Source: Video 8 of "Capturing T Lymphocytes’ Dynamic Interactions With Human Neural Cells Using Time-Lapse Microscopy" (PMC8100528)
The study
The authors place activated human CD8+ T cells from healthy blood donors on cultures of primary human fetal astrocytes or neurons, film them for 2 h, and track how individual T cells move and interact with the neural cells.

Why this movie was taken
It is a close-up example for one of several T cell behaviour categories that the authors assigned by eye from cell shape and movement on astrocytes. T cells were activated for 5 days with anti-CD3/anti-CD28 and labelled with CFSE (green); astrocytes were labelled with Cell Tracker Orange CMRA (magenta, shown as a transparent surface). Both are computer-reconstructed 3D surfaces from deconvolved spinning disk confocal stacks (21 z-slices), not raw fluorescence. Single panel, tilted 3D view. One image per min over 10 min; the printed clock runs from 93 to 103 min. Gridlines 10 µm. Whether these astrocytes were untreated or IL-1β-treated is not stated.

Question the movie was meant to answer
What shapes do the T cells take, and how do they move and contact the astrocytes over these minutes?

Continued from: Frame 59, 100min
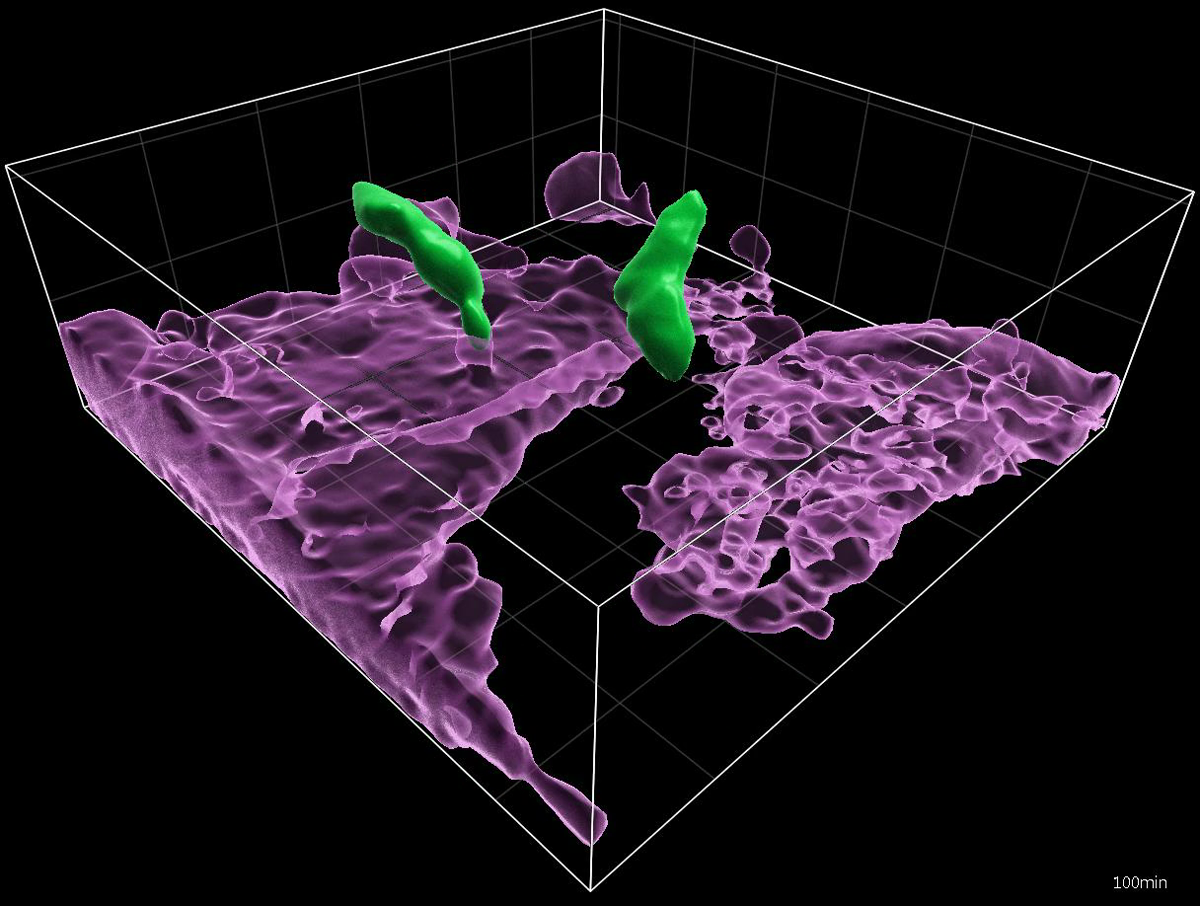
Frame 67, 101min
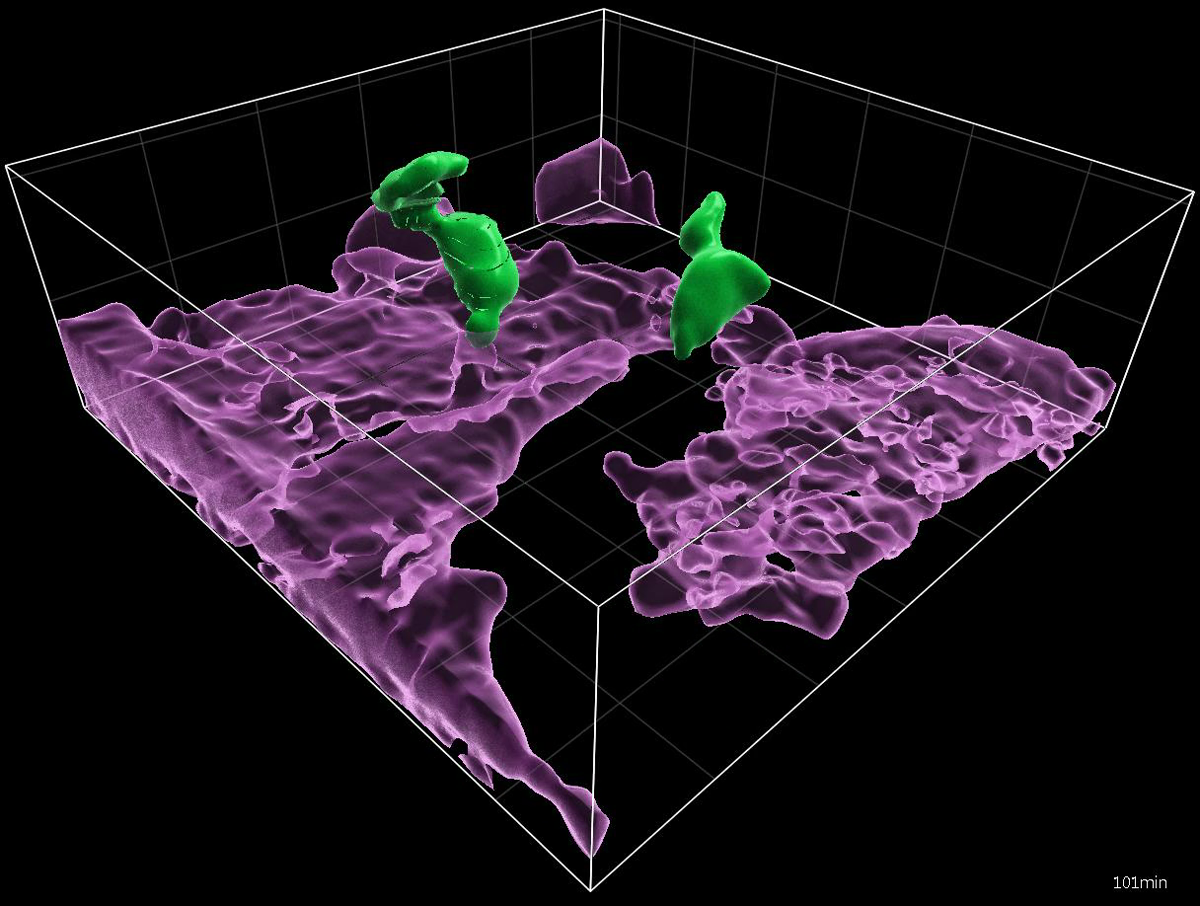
The T cell in the gap reverses the side it is pushing from, which supports reading its arm as a temporary probe. The shoulder that bulged toward the broad astrocyte sheet is gone, and a broad, blunt corner now points toward the opposite astrocyte. Its arm thins to a small knob behind a narrow neck while the lower body widens, suggesting that cortical contraction drove cytoplasm out of the arm and into a new actin-driven protrusion. Its base shifts only a few micrometres, so it turns and reshapes more than it travels; contact on either side is unproven.

The T cell on the sheet holds its foot for an eighth minute, still in the pedestal. Its middle swells above the foot, and its free end folds into a flattened, hooked lobe on a thin neck. This fits contents moving toward the base while the tip keeps probing, but the shelf-like tip and seams may partly reflect movement between z-slices.

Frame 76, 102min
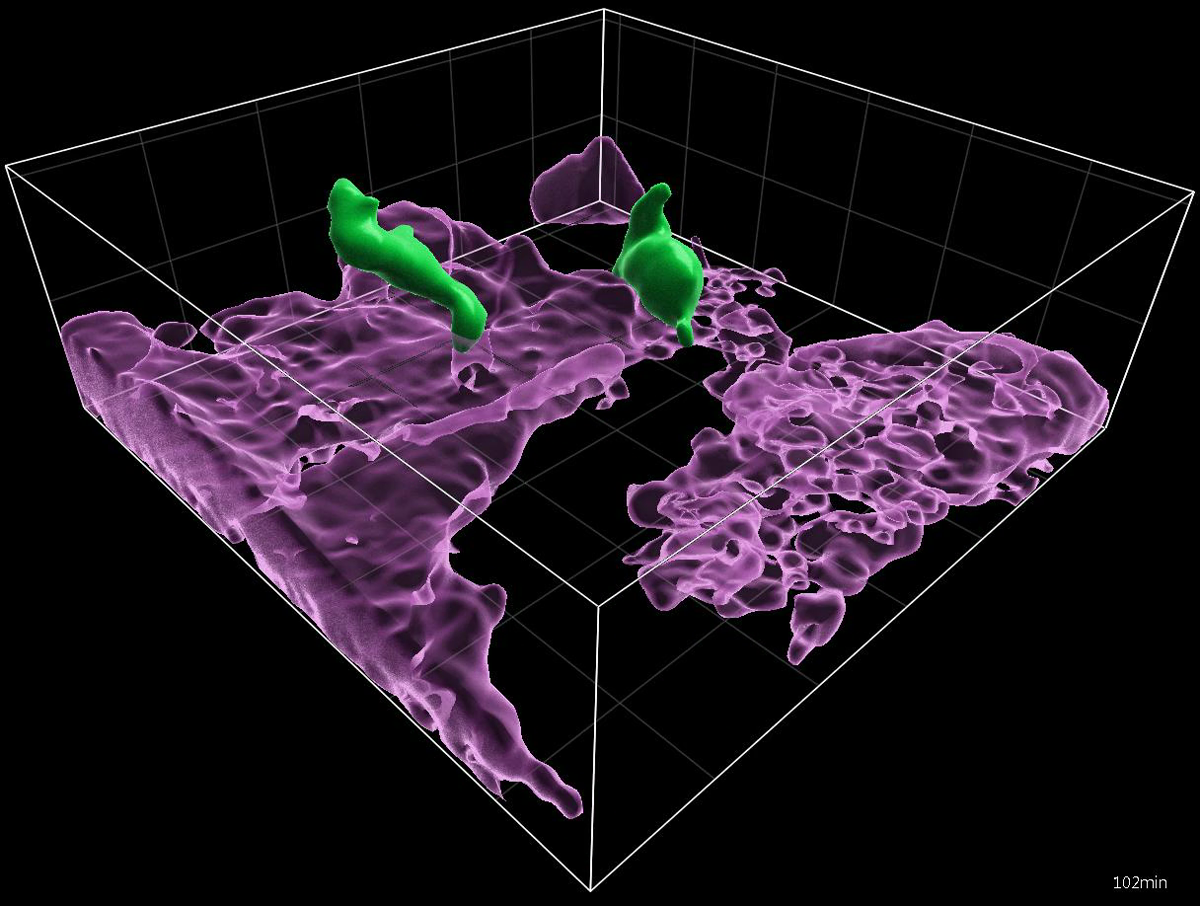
The T cell in the gap abandons its push toward the opposite astrocyte within a minute, so that broad corner was another short-lived probe. It swings its body several micrometres back toward the broad sheet and rounds it into a bulb, keeping a slim, hooked arm at the free end. Its base hardly shifts but narrows to a small stub. This fits the corner collapsing and cortical contraction gathering cytoplasm centrally, with the stub perhaps a uropod still holding locally. The body overlaps the sheet's edge, but contact remains unproven.

The T cell on the sheet holds its foot for a ninth minute while its hooked lobe unfolds and its swollen middle slims into a long, slanting body, suggesting that contents are moving back outward. The pinch above the foot is gone and the foot is thicker, still set in the pedestal. The cell therefore keeps cycling between extension and gathering around one hold. The new holes in the astrocytes are probably reconstruction changes, not T cell damage.

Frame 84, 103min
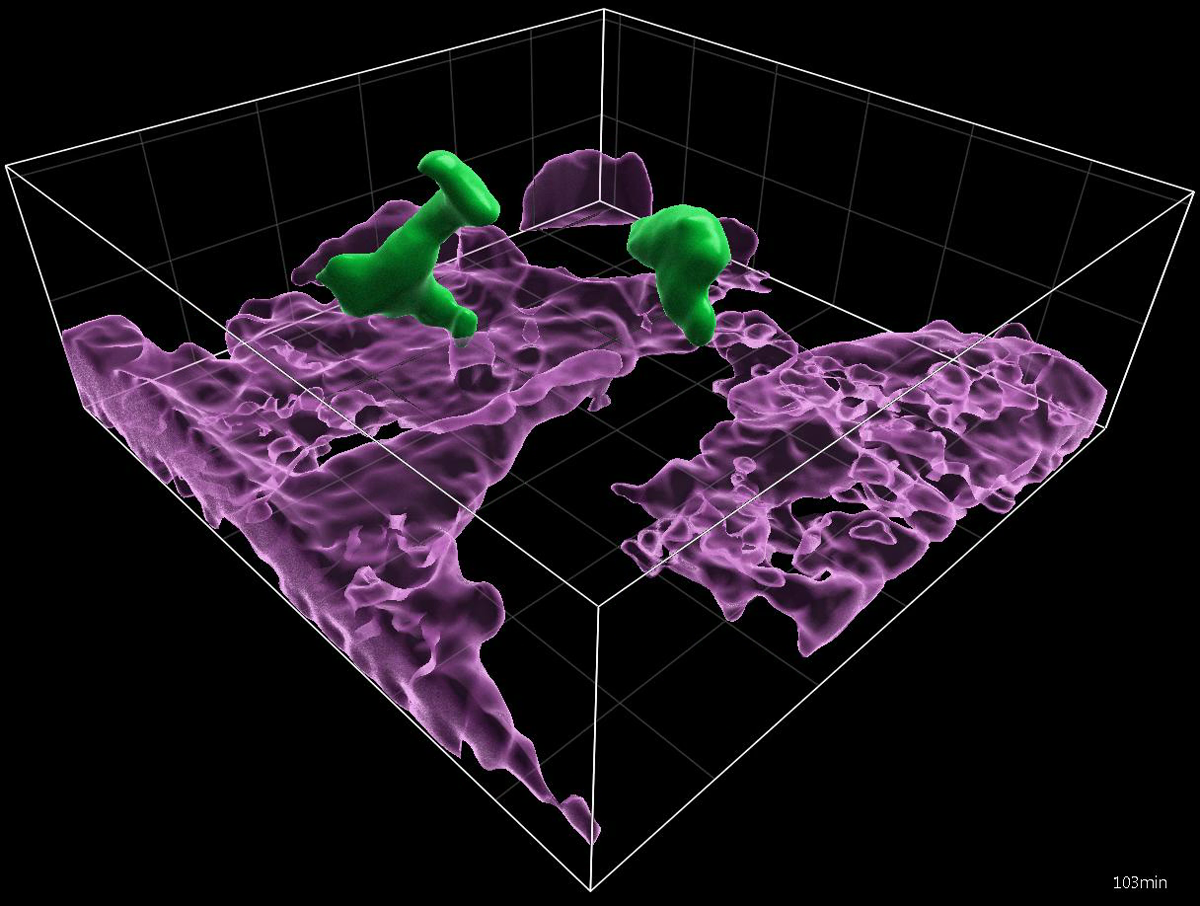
The T cell on the broad sheet now pushes in two directions at once, while its foot still lies behind the raised astrocyte fold. The foot has crept to the fold's other side, about 3 µm from where it began, and the fold has hardly moved. The slanting body gives way to a broad, pointed lobe over the sheet and a thick arm on the other side, ending in a flattened, hammer-shaped head. Probably two actin-driven protrusions are competing for the cell's contents, with neither established as a front. If the arm stands upright, its head lies near the top of the imaged depth, so its flat shape may be exaggerated. Across the movie, the cell probes widely from one lasting, slightly mobile hold; the surfaces cannot show whether it recognises antigen.

The T cell in the gap moves its bulk from its middle to its free end, absorbing the slim arm into a blunt head that leans toward the sheet. Its base shifts only about 1 µm but thickens from a stub into a tapering stalk, consistent with cortical contraction redistributing cytoplasm above a local hold. The base now overlaps a thin strip of astrocyte running out from the broad sheet, which could be its support, though contact is unproven. After its early steps, this cell has mostly turned and reshaped rather than travelled.

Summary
Activated T cells move by coupling actin-driven protrusion, myosin-driven contraction and adhesion. None of these molecules is labelled here, so I infer their roles from shape. Both CD8+ T cells stay polarised and change form every minute, but they use their hold on the surroundings differently. The T cell on the broad astrocyte sheet keeps its narrow foot within about 3 µm from 93 to 103 min, against one raised fold of astrocyte. Above it, the body bends, stands upright, swings across by up to 10 µm or more in a minute and finally extends two lobes, probably as contents shift between competing protrusions. The T cell in the gap starts beside the opposite astrocyte and travels toward the sheet, with its clearest step at 95–97 min as the front spreads and the rear follows. Its fastest rear steps, about 5–6 µm in a minute, are close to the roughly 6 µm/min reported for activated human T cells on ICAM-1 (PMC3428288). At 98 min it throws out an arm, and by 100 min its base has left the opposite astrocyte's edge. It then mostly turns and reshapes as its base slows to 1–2 µm/min. Large changes in astrocyte area are probably reconstruction effects.

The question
The movie answers this partly. Shapes are clear: the T cells form bent rods (93 min), spread fronts and knob-ended arms (96 min), columns with a bulky base (98 min), necked or hooked forms (101 min), and a forked cell with a hammer-shaped head (103 min). Movement is also clear: one cell pivots around a lasting foot, while the other crosses the gap and then probes largely in place. Contact is less certain. The foot on the sheet is convincing because it stays at the same fold at all eleven time points, its tip usually showing through it. The gap cell's contacts could be overlap in this tilted view. The movie's legend calls this behaviour "dancing", and body swinging over a small hold fits that name. It differs from the same study's close-ups of "scanning" cells, which travel across the astrocytes, and "poking" cells, which stay compact in one place. Later work groups dancing with scanning as kinapse-like, as opposed to synapse-like poking (PMC10513376). Nothing here shows antigen recognition or killing.

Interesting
1. One foot survives repeated body swings, so adhesion may be uncoupled from protrusion, perhaps in an anchored uropod. It is not a rigid anchor, because it slips by up to 2 µm in a minute. I am fairly confident of the persistence, but not of the mechanism. IL-1β-treated human astrocytes mostly express ICAM-1 (PMC9434874), but this culture's treatment is not stated. LFA-1 or ICAM-1 blockade, with live actin and uropod markers, could test it.

2. The astrocyte fold under that foot, about 5 µm wide, is present throughout and stays still while the foot creeps from one side of it to the other. Dye bleed-through should follow the foot, and the gap cell, carrying the same dye, raises no such surface, so bleed-through is less likely. The fold could be an astrocyte docking structure, resembling the ICAM-1-rich ones that endothelium raises around leukocytes (PMC4701507), or an astrocyte ridge that was there before the T cell arrived. Confidence in either is low because the movie does not show the foot's arrival. Earlier frames, an astrocyte membrane reporter, ICAM-1 staining and electron microscopy would help.

3. The gap cell's base slows once close to the sheet, while its upper body keeps reshaping. Local adhesion or chemokine cues might switch crawling to probing. Confidence is low from one cell. Many tracks aligned to arrival at astrocytes, with integrin or chemokine-receptor blockade, could test this.

